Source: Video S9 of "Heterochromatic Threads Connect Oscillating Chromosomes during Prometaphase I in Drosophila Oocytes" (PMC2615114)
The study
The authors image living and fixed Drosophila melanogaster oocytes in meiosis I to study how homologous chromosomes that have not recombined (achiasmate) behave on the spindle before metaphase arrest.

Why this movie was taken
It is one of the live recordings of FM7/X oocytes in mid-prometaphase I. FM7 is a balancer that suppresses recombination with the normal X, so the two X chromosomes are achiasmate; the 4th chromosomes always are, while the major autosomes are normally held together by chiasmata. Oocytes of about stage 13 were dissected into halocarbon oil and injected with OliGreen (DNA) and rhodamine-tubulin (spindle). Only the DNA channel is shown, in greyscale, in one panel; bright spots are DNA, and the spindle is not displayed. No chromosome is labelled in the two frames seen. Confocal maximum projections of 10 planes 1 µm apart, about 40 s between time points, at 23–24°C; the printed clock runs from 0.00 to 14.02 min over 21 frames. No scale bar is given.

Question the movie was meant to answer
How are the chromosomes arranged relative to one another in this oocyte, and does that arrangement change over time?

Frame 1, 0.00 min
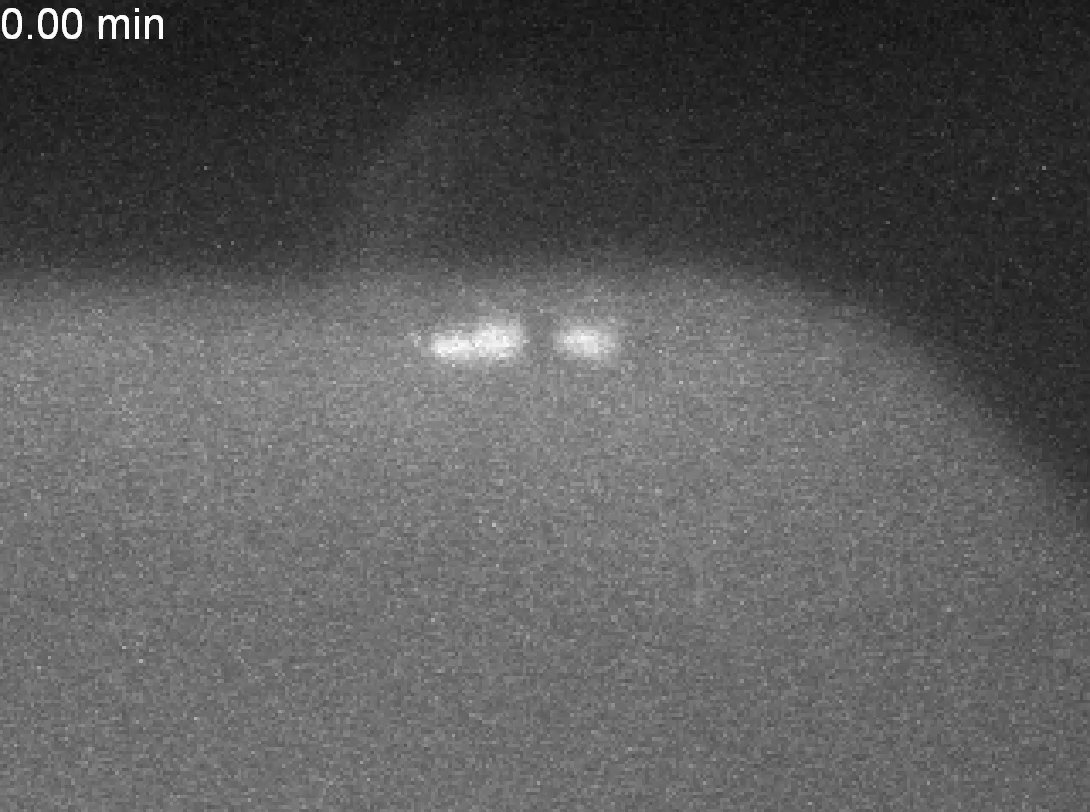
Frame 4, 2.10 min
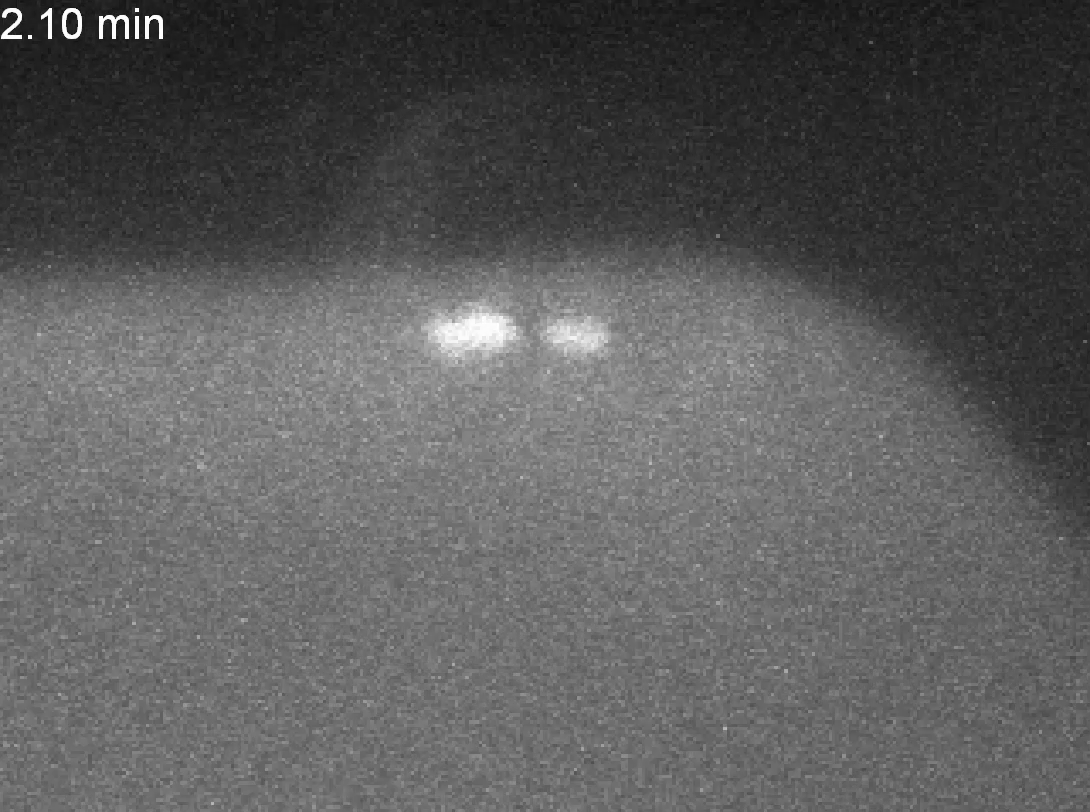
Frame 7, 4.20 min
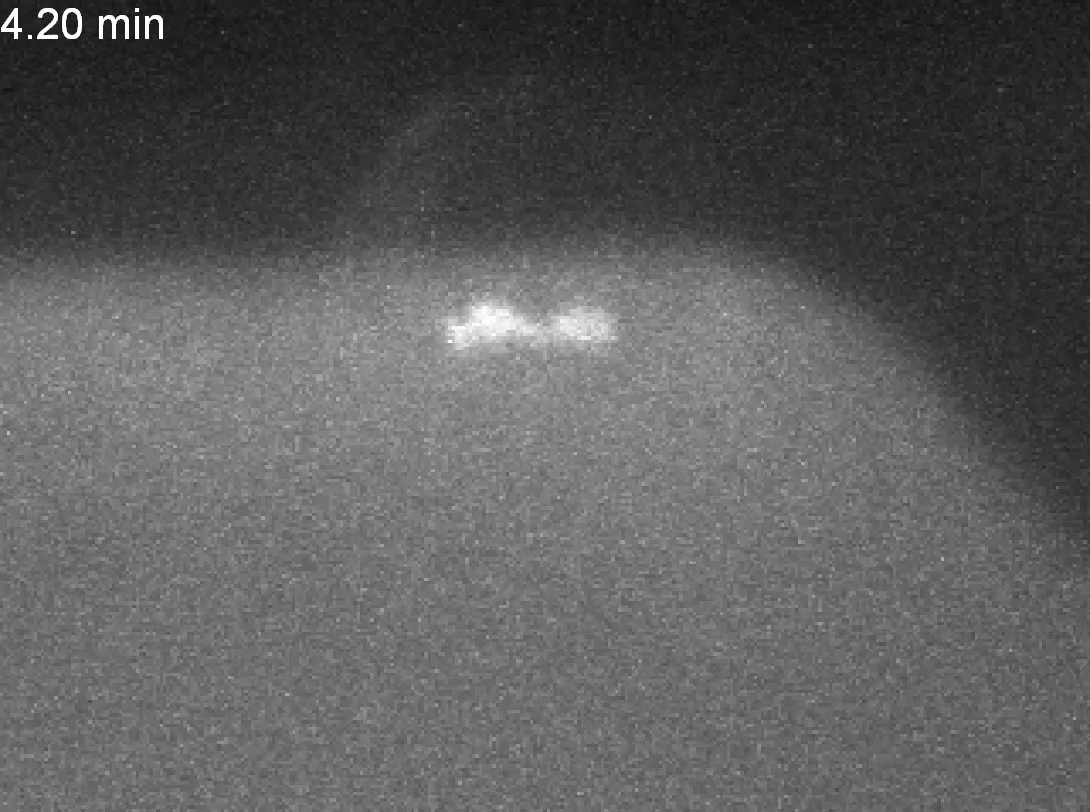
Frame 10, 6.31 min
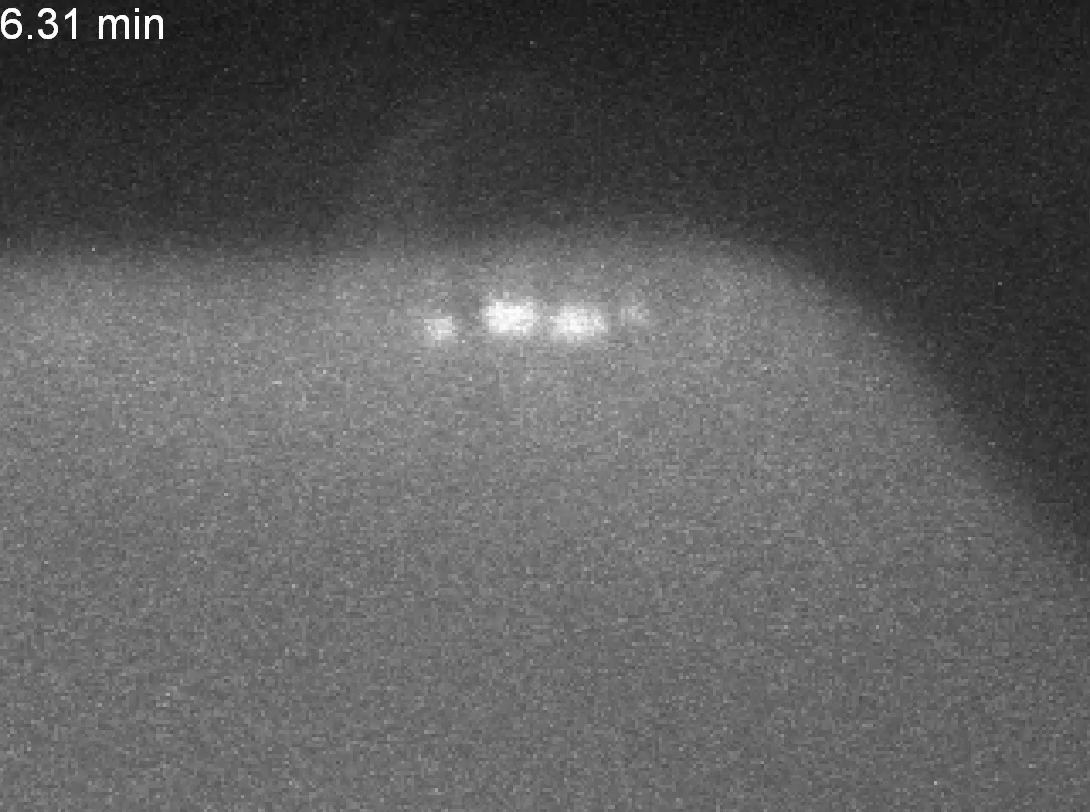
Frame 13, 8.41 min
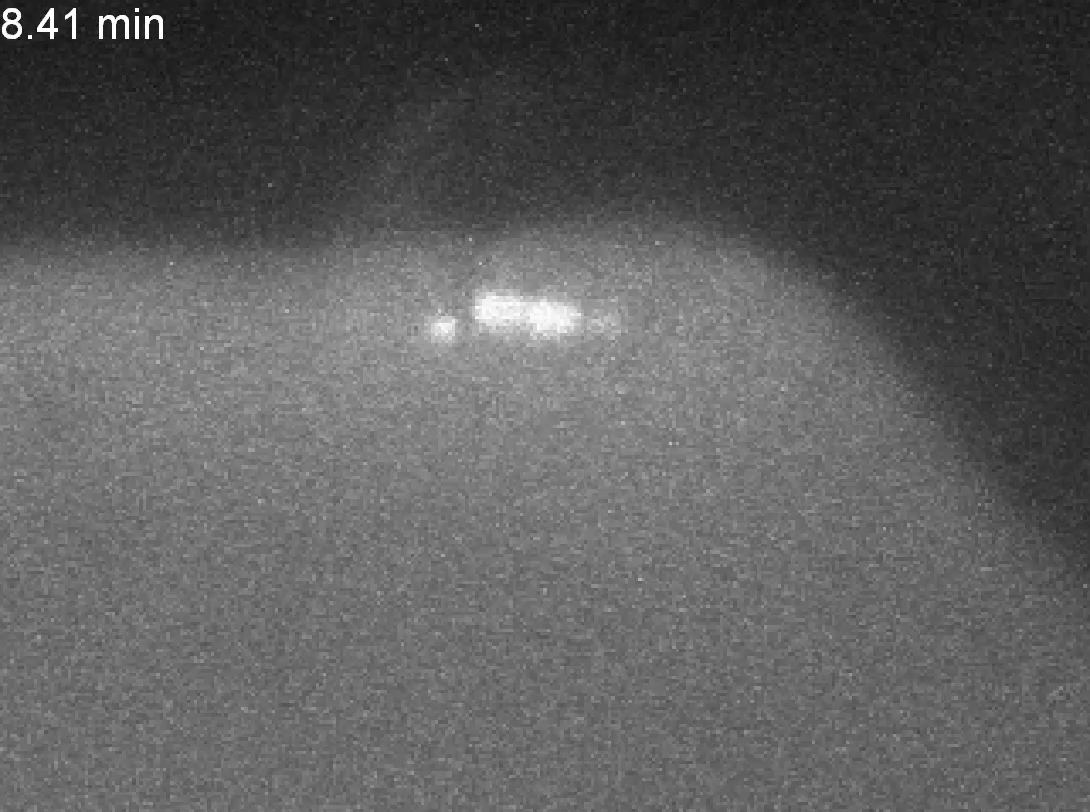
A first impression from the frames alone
A chromosome-sized amount of DNA appears to cross the spindle midzone in about two 42 s steps. Seen: two bodies are clearly apart at 3.50 min, a thick DNA bridge joins them at 4.20 min, and the bridge is gone at 4.91 min, when the receiving body is clearly brighter and stays so. My earlier readings put the lasting gain at about an eighth of total DNA, which is what one X would carry. Known: FM7 and X lack chiasmata, so nothing need hold them on one side. Inference: an X that shared a side with its partner reoriented by crossing to the other half-spindle. The alternatives are a stretched autosomal arm that recoiled into the other body, or overlap and focus changes in the projection.

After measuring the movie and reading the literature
An X chromosome switches sides of the spindle
In one fly egg cell, DNA in roughly the amount of one X chromosome moves within about two minutes from one chromosome group to the other across the middle of the spindle, which is what the authors themselves report for this movie.

Two tests that would settle this cannot be run: there is no tag for the X and no raw z-stack. A third, mass balance in the projection, did not close: the right side gains about 76k units while the left loses about 26k. What follows is one event in one oocyte.

The event itself is real. Two DNA bodies are separate for six frames, DNA fills the gap at 4.20 min, and the gap is clear again at 4.91 min. The right body's share of signal is 0.324 +/- 0.020 before and 0.465 +/- 0.022 over frames 8-21, without overlap. Other settings and the green channel of S8 agree before the step and just after it. The timing is softer than the first reader wrote. The rise from frame 6 to 8 (0.076) is hardly larger than a later dip (0.072), and the clear step is frames 6-9 (0.130), about 126 s. The gap also fills in later frames as the large bodies meet, so the bridge alone proves little.

Video S8 is the same oocyte with tubulin (green correlation 0.977-0.986). All the DNA is in one bipolar spindle and the gap lies near its middle.

The best reading is that both unrecombined Xs began on the left beside one autosome pair, the other pair lay on the right, and one X crossed. Afterwards the chain is small, large, large, small. The share gain of about 0.14 is near the one-eighth expected of an X, but the projection makes that amount approximate. Which chromosome forms the bridge, and what moves it, is untested.

Among five other movies, a crossing is visible in S8 (the same oocyte), S7 and S12, and not in the sampled frames of FM7/X S4 or X/X S13. That is two independent repeats.

The authors report this. The Results say the Xs began on the same side and one moved across, citing S8 and S9; both legends say an X crosses the midzone; they count 3/19 FM7/X oocytes. Figs 4, 9 and S2 show or model the same behaviour in other oocytes. Fig 2 shows Xs on one side in 9/703 fixed oocytes. Figs 1, 3, 5-8 and S1 were also opened. A commentary and a later paper repeat the general finding, and two searches found nothing closer.

Only a rough DNA share and transit time for this oocyte are added. The finding is sound but is the movie's stated point.

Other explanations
Autosomal arm that stretched and recoiled: about 4%; fits the brief bridge, does not predict a separate right poleward body afterwards. Focus, tilt or overlap as the whole cause: about 6%. For: left loss is only a third of right gain, total rises 13%, left fell before the bridge. Against: the share stays high for all 14 later frames and the arrangement becomes a four-body chain. It very likely distorts the measured amount. Small bodies are 4ths: about 2%; the left one is too large, the fainter right one could include a 4th (Fig 2 shows 4ths as small dots beyond the Xs). Splice, drift, saturation: no sign of these.

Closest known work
Nearest: PMC2615114 (opened, the source): same oocyte, same conclusion; it lacks only the timing and signal share measured here. PMC2631148 (opened): commentary restating achiasmate movement and threads. PMC4207608 (opened in part): restates these movements; its subject is Top2. PMC4608789 (search opening only): kinetochore attachment in Drosophila oocytes; not this event.

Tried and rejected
Quadratic background over-subtracted the gaps; replaced by local background. Over-wide split search misplaced frames 15-16; fixed in a check. Mass conservation failed. The frame 6-8 step alone is not clearly above later fluctuation, so 'two 42 s steps' is softened to two to three intervals.

